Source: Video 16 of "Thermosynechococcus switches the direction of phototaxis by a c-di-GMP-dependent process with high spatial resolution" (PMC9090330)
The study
The authors film single cells of this rod-shaped, heat-loving cyanobacterium on glass at its growth temperature, shine light of chosen colours from the side, and test how photoreceptors, a second messenger and type IV pili (thin filaments that extend and retract) take part in movement.

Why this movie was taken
The pili are not visible in this imaging mode, so 200 nm polystyrene sulfate beads are added; beads caught by a pilus report its extension or retraction. One wild-type cell is filmed at 45°C by dark-field microscopy, where cell and beads both look bright. Lateral light comes from the right; its colour is not stated in the caption. The dark-field observation light described for bead assays is itself blue. For this analysis the authors chose cells lying perpendicular to the lateral light axis. Single panel, 42.0 × 31.5 µm (about 0.075 µm per pixel); frames about 0.1 s apart, about 30 s in all; the printed clock runs from 00:00 to 00:29.

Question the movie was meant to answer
During lateral illumination, how do the cell and the beads around it move, and where around the cell does any bead movement occur relative to the light direction?

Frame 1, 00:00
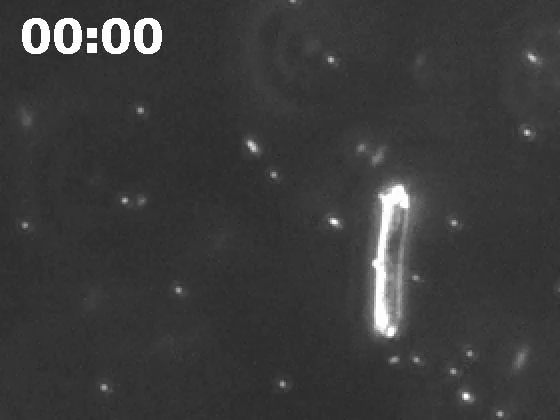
A single rod of *Thermosynechococcus vulcanus*, about 11 µm long, lies on glass with its long axis across the path of the lateral light, so one flank faces the source and the other faces away, while both poles sit roughly equally placed relative to it. Such cells move by twitching: type IV pili are extended by polymerising pilin, attach to a surface, then retract and pull the cell. In other work on cyanobacteria, the ATPases PilB and PilT1 drive extension and retraction (PMC12288463), and cyclic di-GMP is among the signals that affect motility and phototaxis (PMC13001216). How a rod steers is the open point: it could reorient and lead with a pole, or bias its pili to one side of the same pole and move sideways.

The beads stand in for the invisible pili. One drawn to the cell would report retraction, one pushed away extension, and the side where this occurs would map pilus activity against the light.

At the start, a bright point on the flank away from the light and another at one pole are probably beads already held at the surface. Others lie within a few micrometres of both poles and both flanks; a single frame cannot tell which are free and which are stuck to the glass. The brighter far flank may simply reflect dark-field scattering, so it is not evidence of light sensing. One frame cannot show motility or active pili.

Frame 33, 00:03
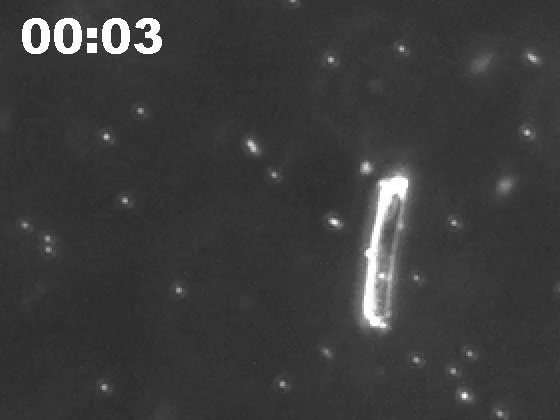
The cell has begun to twitch. It advances about 0.7 µm along its own axis while its trailing pole swings nearly 1 µm away from the light; the leading pole hardly shifts sideways, so the rod tilts by about 4°. Most of the swing comes in the last half second. Nearby beads on both flanks stay put, which rules out stage drift, and the bead on the far flank travels with the cell, supporting the idea that it is attached. Such uneven motion fits retracting pili pulling from the leading pole, while a release or a pull at the trailing pole lets that end slide, but which of these occurred is a guess.

Pili are probably already handling beads at both poles, on more than one side. A bead beyond the trailing tip closes in over about 2 µm at roughly 3 µm/s, and later another reaches that pole's lit corner. At the leading pole's shaded corner a bead moves out about 1 µm and is drawn back, and from the trailing pole's shaded corner one creeps outward by about 2 µm. A free 200 nm bead would jump roughly a micrometre between frames, so such small, even steps suggest a tether, though runs this short are weak evidence. One small swing is not yet phototaxis.

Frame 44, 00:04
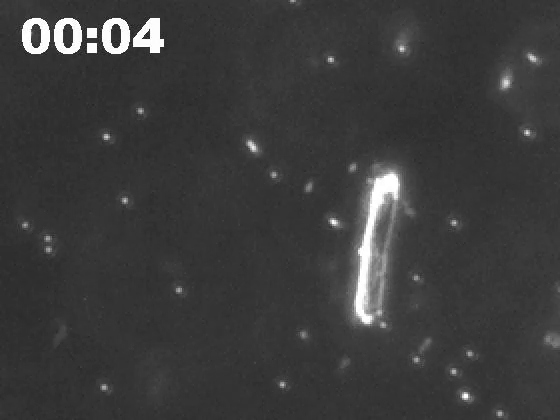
The rod now shifts sideways with both poles, about 0.7 µm away from the light at the trailing pole and 0.35 µm at the leading one, with only about 0.2 µm of advance along its axis. The trailing pole slides first and the leading pole follows without fully catching up, so the tilt grows by another degree or two before both slow. The swing I described was therefore probably the first half of a sidestep rather than a turn to lead with a pole. Pili anchored on the shaded side of both poles and retracting one after the other would produce this, though release of tension from the lit side is also possible.

A bead at the trailing pole stays on the glass as the cell leaves it behind, while the bead on the far flank still rides along. Several blurred beads linger around the leading pole on its shaded side, but others flit past its lit side. None makes a traceable inward run, so where the sideways pull comes from is inferred from cell motion.

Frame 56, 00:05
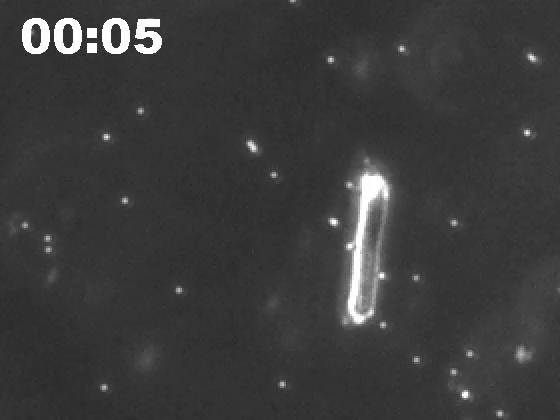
The cell now shows its pili at work: at both poles, on the shaded side, beads are reeled in. One bead about 3 µm out from the leading pole runs almost straight to it at a steady 2.5 µm/s, and another reaches the shaded side of the trailing pole at a similar speed. Even steps over more than a second are not how a free bead diffuses, and beads elsewhere show no common flow, so retracting pili are the best explanation. Another bead joins the leading pole, though its path is less regular.

Meanwhile the rod slides away from the light, about 0.9 µm at the leading pole and 0.6 µm at the trailing one, with almost no axial advance. Pili attached to glass on that same side would produce this sidestep, supporting my earlier guess. No comparable inward run appears on the lit side; the bead emerging at that flank is stuck to the glass and left behind. The far-flank bead now protrudes slightly, perhaps shifting on its attachment.

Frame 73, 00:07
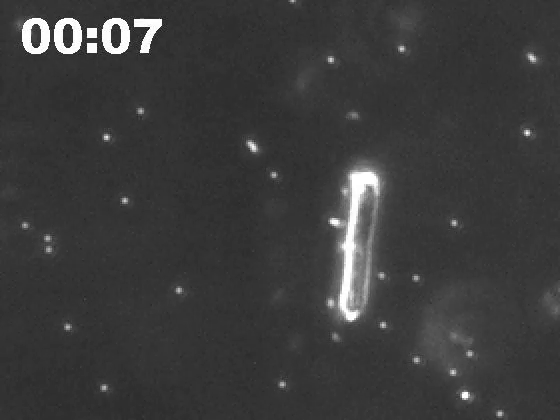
The cell keeps sidestepping away from the light, about 0.6 to 0.8 µm at each pole with only slight axial advance, and its poles still take turns. The trailing pole creeps over most of the interval, whereas the leading pole barely moves and then jumps about 0.4 µm in the last few tenths of a second. Separate pili loading and retracting at each pole would give this rhythm.

On the shaded side of the trailing pole, a bead closes in over more than 2 µm at nearly 3 µm/s and nearly reaches the cell, repeating the earlier reeling in. The bead collected there before now moves out by nearly 2 µm, away from the pole, before edging back slightly. Its fairly steady course may mean it is carried on an extending pilus, though release and diffusion could also explain it. Beads also gather at the shaded corner of the leading pole, by less clear paths. I see no inward run on the lit flank, where the stuck bead simply falls further behind.

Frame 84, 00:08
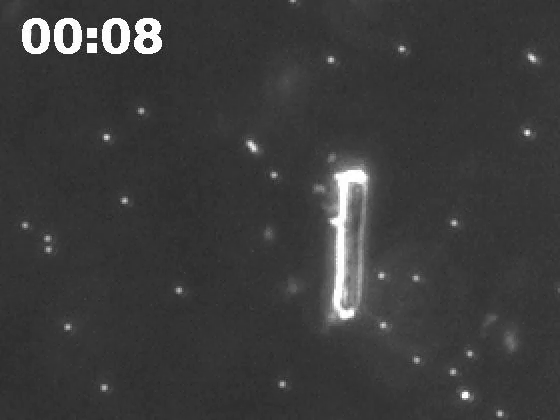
The cell continues its sidestep away from the light, and now the leading pole does more of the work: it moves about 0.9 µm at a fairly even pace, against about 0.4 µm at the trailing pole. Axial advance is slight, so the rod turns a couple of degrees back toward perpendicular, as expected if each pole pulls separately.

At the trailing pole, a bead about 1 µm off the shaded side of the tip is drawn in at roughly 3 µm/s, matching the earlier retractions. At the leading pole's shaded corner, beads separate outward in the last few tenths of a second, possibly carried by extending pili, but release and diffusion fit as well. The stuck beads beside the lit flank only fall further behind.

The bead that had ridden on the shaded flank comes loose at the start: it jumps almost 1 µm off the surface, wanders beside the flank, and moves toward the leading pole. A different bead, fixed to the glass on this side since the beginning, now touches the flank as the cell closes on it without moving it.

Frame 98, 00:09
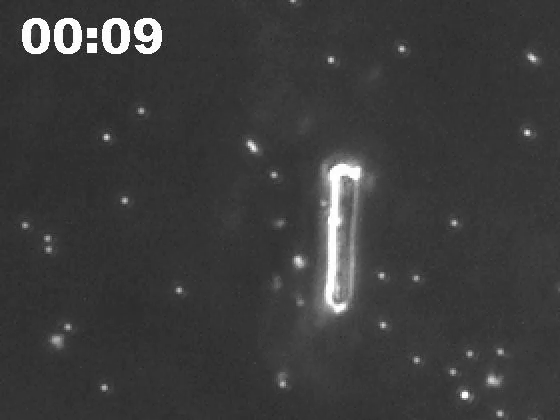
The cell keeps sidestepping away from the light, about 0.6 µm at each pole with nearly as much axial advance. Both poles now move together, faster early and slower later, so the tilt barely changes; probably their pili happened to pull in near synchrony rather than in turn.

On the shaded side of the trailing pole, a bead leaves the tip and travels about 3 µm outward at roughly 3–4 µm/s before a sharper sideways jump. The steady part could be a bead carried by an extending pilus, and the jump its release, but diffusion is not excluded. Another bead closes in on this end at a similar speed but wavers, so it is weaker evidence of retraction. Two beads also settle onto the leading pole's shaded corner late on, by paths too blurred to trace back.

The cell slides over the glass-held bead on its shaded flank without moving it. A bead appears briefly at the lit corner of the leading pole with no traceable path, so it does not establish pilus activity there.

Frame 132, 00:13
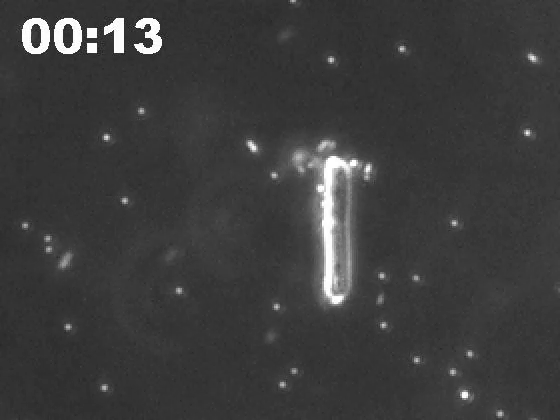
The cell has largely run out of sideways pull. Its leading pole shifts about 0.5–0.7 µm away from the light, most of it in the first second and a half, then only creeps. The trailing pole gains almost nothing sideways, although the rod still advances about 0.7 µm along its axis. The uneven step brings the rod nearly perpendicular to the light again. Fewer productive pilus attachments on the shaded side could explain the slowdown, but stalled retraction or sticking to glass fit too.

Loose beads are still being drawn to the leading pole. In the first second one runs more than 2 µm to its shaded corner at about 3 µm/s, and near the end another comes in from ahead of the tip at a similar speed. Retraction therefore probably continues while the cell slows. In the last second the bright polar cap thins as other beads spread outward, some over 1 µm from the cell, mainly on the shaded side; either extending pili carry them or they have come loose.

Two beads beside the lit corner stay put once they appear, so they are probably stuck rather than reeled in. At the trailing pole, a bright bead speeds down the shaded flank and meets that corner early; bead gathering then fades, consistent with its weak sidestep.

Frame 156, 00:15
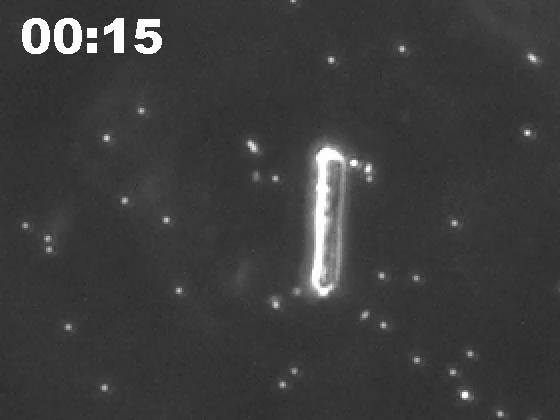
The cell regains its sideways pull, but mainly at one end. The trailing pole slides about 1 µm away from the light, most quickly in the first second, while the leading pole gains only about 0.2 µm; the rod tilts by about 4° and advances about 0.6 µm. The earlier slowdown at the trailing pole was thus only a pause, and each pole again seems to pull on its own.

On the shaded side, the trailing pole appears to reel in a bead from over 3 µm behind it at a steady 3 µm/s, as retraction would. At the leading pole the cluster disperses, and one bead seems to travel outward for over 3 µm at about 2.4 µm/s before edging back. Such even steps favour an extending pilus more than the earlier unresolved spreading did, though frame-to-frame identity is not certain.

The lit side is not silent: a bead that hovered near the trailing pole then closes in at about 3–4 µm/s and disappears on contact, while another drifts outward. Some pili may therefore work there too, while net pull still favours the shaded side. The beads at the leading pole's lit corner stay where they are, so glass holds them.

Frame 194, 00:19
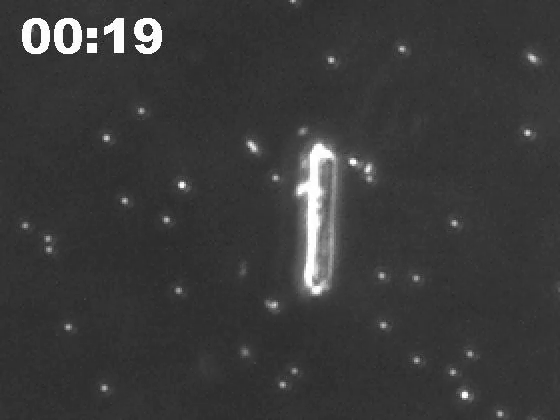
The cell pauses, then resumes its sidestep. For about 2 s its leading pole creeps and its trailing pole hardly moves; both then slide away from the light together, for a total near 0.5 to 0.7 µm with little axial advance. Such stop-and-go fits tension building before an attachment yields, or new pili engaging.

Pili probably retract and extend on the shaded side. A bead over 4 µm from the leading pole runs in at about 3 µm/s and merges with its shaded corner. At the trailing pole's shaded corner, one bead completes what looks like a whole pilus cycle: it is drawn in by about 2 µm, sits on the surface for a few tenths of a second, then moves out again by more than 2 µm at about 2 µm/s. A neighbour travels outward nearly 4 µm at a similar pace. In-and-out motion of the same bead favours an extending pilus, though release is not excluded.

On the lit side, the trailing pole draws in a bead that had lingered behind it, at up to 3.5 µm/s, strengthening the case for some pili there. The clump protruding from the shaded flank appears only at the end, so its origin is unclear.

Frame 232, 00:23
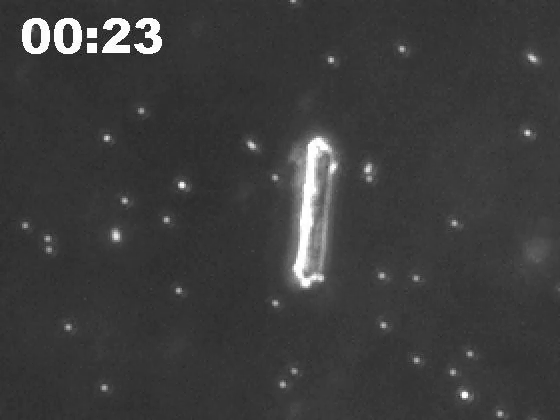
The cell's two ends uncouple again. The trailing pole slides about 0.9 µm away from the light in the first second and a half, then stalls, while the leading pole gains almost nothing sideways. The rod tilts 3–5° and creeps about 0.5 µm forward, so pull probably persists at the shaded trailing corner while the leading pole lacks productive attachments or is held.

Beads are drawn in on both sides. On the shaded side, two reach the trailing corner, the first over about 1.5 µm while that pole is sliding, the second over about 2 µm in half a second. In the second half, another runs more than 3 µm to the leading pole at about 2.4 µm/s. In the last second a bright bead about 16 µm out on this side starts moving toward the trailing pole at about 3 µm/s, too far away to link to a pilus yet.

On the lit side, a bead beside the leading corner, immobile for seconds, suddenly moves about 1.5 µm to that flank. Since the pole does not approach it, a retracting pilus probably tore it off the glass, so it was not permanently fixed as I assumed. Another bead joins the trailing pole's lit corner. Lit-side pili could therefore be restraining the sidestep, though that is a guess.

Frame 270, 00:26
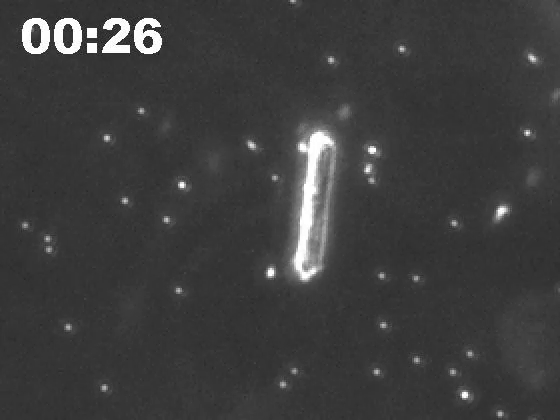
The cell's sidestep stalls, yet its pili probably go on retracting. Neither pole gains ground away from the light, and the rod only creeps about 0.5 µm along its axis. Meanwhile the bead far out on the shaded side, now about 14 µm away, travels toward the trailing pole's shaded corner for almost 4 s at about 3 µm/s, ending about 2 µm short. It sways by a micrometre or two at first and less as it nears the cell, as a bead on a shortening tether would. If one pilus holds it, that pilus is longer than the cell itself. A pilus holding a loose bead moves the bead rather than the cell, so the stall probably reflects too few anchors on glass.

From the shaded flank near the leading pole, another bead moves outward 6–7 µm in about 2 s, slowing and blurring; extension or release both fit. Its course is opposite to the incoming bead's, which argues against a simple flow. A different bead reaches that pole's shaded side at nearly 3 µm/s by the end, and one ahead of its lit side closes from over 6 µm to about 3 µm.

The lit-side beads leave both ends early, yet the sidestep does not resume, weakening my guess that lit-side pili were restraining it.

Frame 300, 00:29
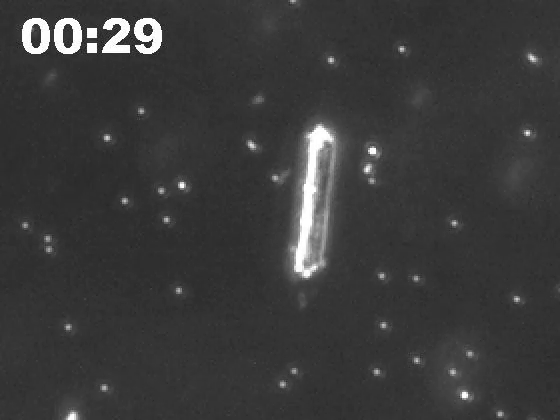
The cell still does not resume its sidestep, although beads are pulled in at both poles. The bead that was about 2 µm short of the trailing pole's shaded corner reaches it within about half a second, keeping its pace of about 3 µm/s. A run that holds its speed to the end and stops on contact strengthens the retraction reading. The pole does not move toward the bead, as expected when the load is loose rather than glass.

The leading pole does the same from ahead and slightly to the lit side: a bead covers its last 2 µm or so evenly at nearly 3 µm/s, touches the tip, slips off briefly and joins it again. The rod meanwhile advances only 0.2–0.4 µm along its axis, with no gain away from the light at either pole.

Across the movie the cell has moved about 5.5 µm away from the light and about 4.4 µm along its own axis, with bead runs most frequent on the shaded side of both poles. That supports asymmetric pilus activity within each pole, though runs from the tip and the lit side make it a bias, and one cell without a dark control cannot prove that light sets it.

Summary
The rod moves by twitching: type IV pili, reported here by beads, extend, attach and retract from both poles. Attached to glass, a retracting pilus pulls the cell; attached to a loose bead, it reels in the bead. After a tilting start with a few short bead runs (00:03), the cell sidestepped away from the light with its long axis still roughly across the beam, its poles often moving unequally (00:04–00:09). From 00:05, beads ran at about 2.5–3 µm/s to the shaded side of both poles; outward runs suggested extension less securely, best where one bead was drawn in and then moved out again (00:19). The sidestep slowed by 00:13, resumed mainly at the trailing pole by 00:15, paused and restarted at both poles by 00:19, and survived only at the trailing pole by 00:23. It then stalled while retraction probably continued (00:26–00:29). Net displacement was about 5.5 µm away from the light plus about 4.4 µm along the axis. Biased pulling within each pole, rather than choice of a leading pole, best fits the sidestep; sideways movement with pili extended asymmetrically from both poles is known in rod-shaped cyanobacteria (PMC12288463).

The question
Partly. The cell's movement is clear: it travels away from the light without turning to lead with a pole (compare 00:00, 00:09, 00:19), while most glass-bound beads stay put. Bead runs occur at both poles, most often on the side away from the light: inward at 00:05, 00:07, 00:13, 00:15, 00:19, 00:23 and 00:26–00:29, with probable outward runs at 00:09, 00:15 and 00:19. Fewer inward runs reach the tips or the lit side (00:03, 00:13, 00:15, 00:19, 00:23, 00:29), so this is a bias, not exclusivity. Moving beads were also detected about twice as often near the poles on the shaded side, so bead supply could inflate the bias, or pili could be the reason beads stay there. Pili themselves are unseen, and diffusion obscures many paths. One cell without a dark or reversed-light control, under blue observation light, cannot show that lateral light sets the bias.

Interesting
1. The cell's sidestep fades while its axial advance does not. It moved sideways about 3.7 µm by 00:09, 1.5 µm more by 00:19, then under 0.5 µm, against roughly 1.2–1.7 µm of axial advance in each period. Adaptation or anchor loss could explain this. The measurement is fairly secure, the cause is not; film many cells for longer, switching the lateral light off and on.

2. A pilus may outreach the cell. One bead approached from about 16 µm (00:22–00:27) at a steady 3 µm/s, which would need a pilus longer than the 11 µm rod, or perhaps a bundle. Only moderately sure: a second bead moving the opposite way argues against flow, but the labelled pili sampled in Videos 17 and 18 reach only about 4 µm. Label the pili while following beads, and repeat in a *pilT1* mutant, where such runs should vanish.

3. The poles often step separately (00:08, 00:15, 00:23), and beads run about ten times faster than the cell. Each pole may sense and pull locally, with mechanical load limiting cell speed. Unequal stepping could be chance; cross-correlate pole motions across cells, illuminate one pole alone, and measure retraction forces with trapped beads.

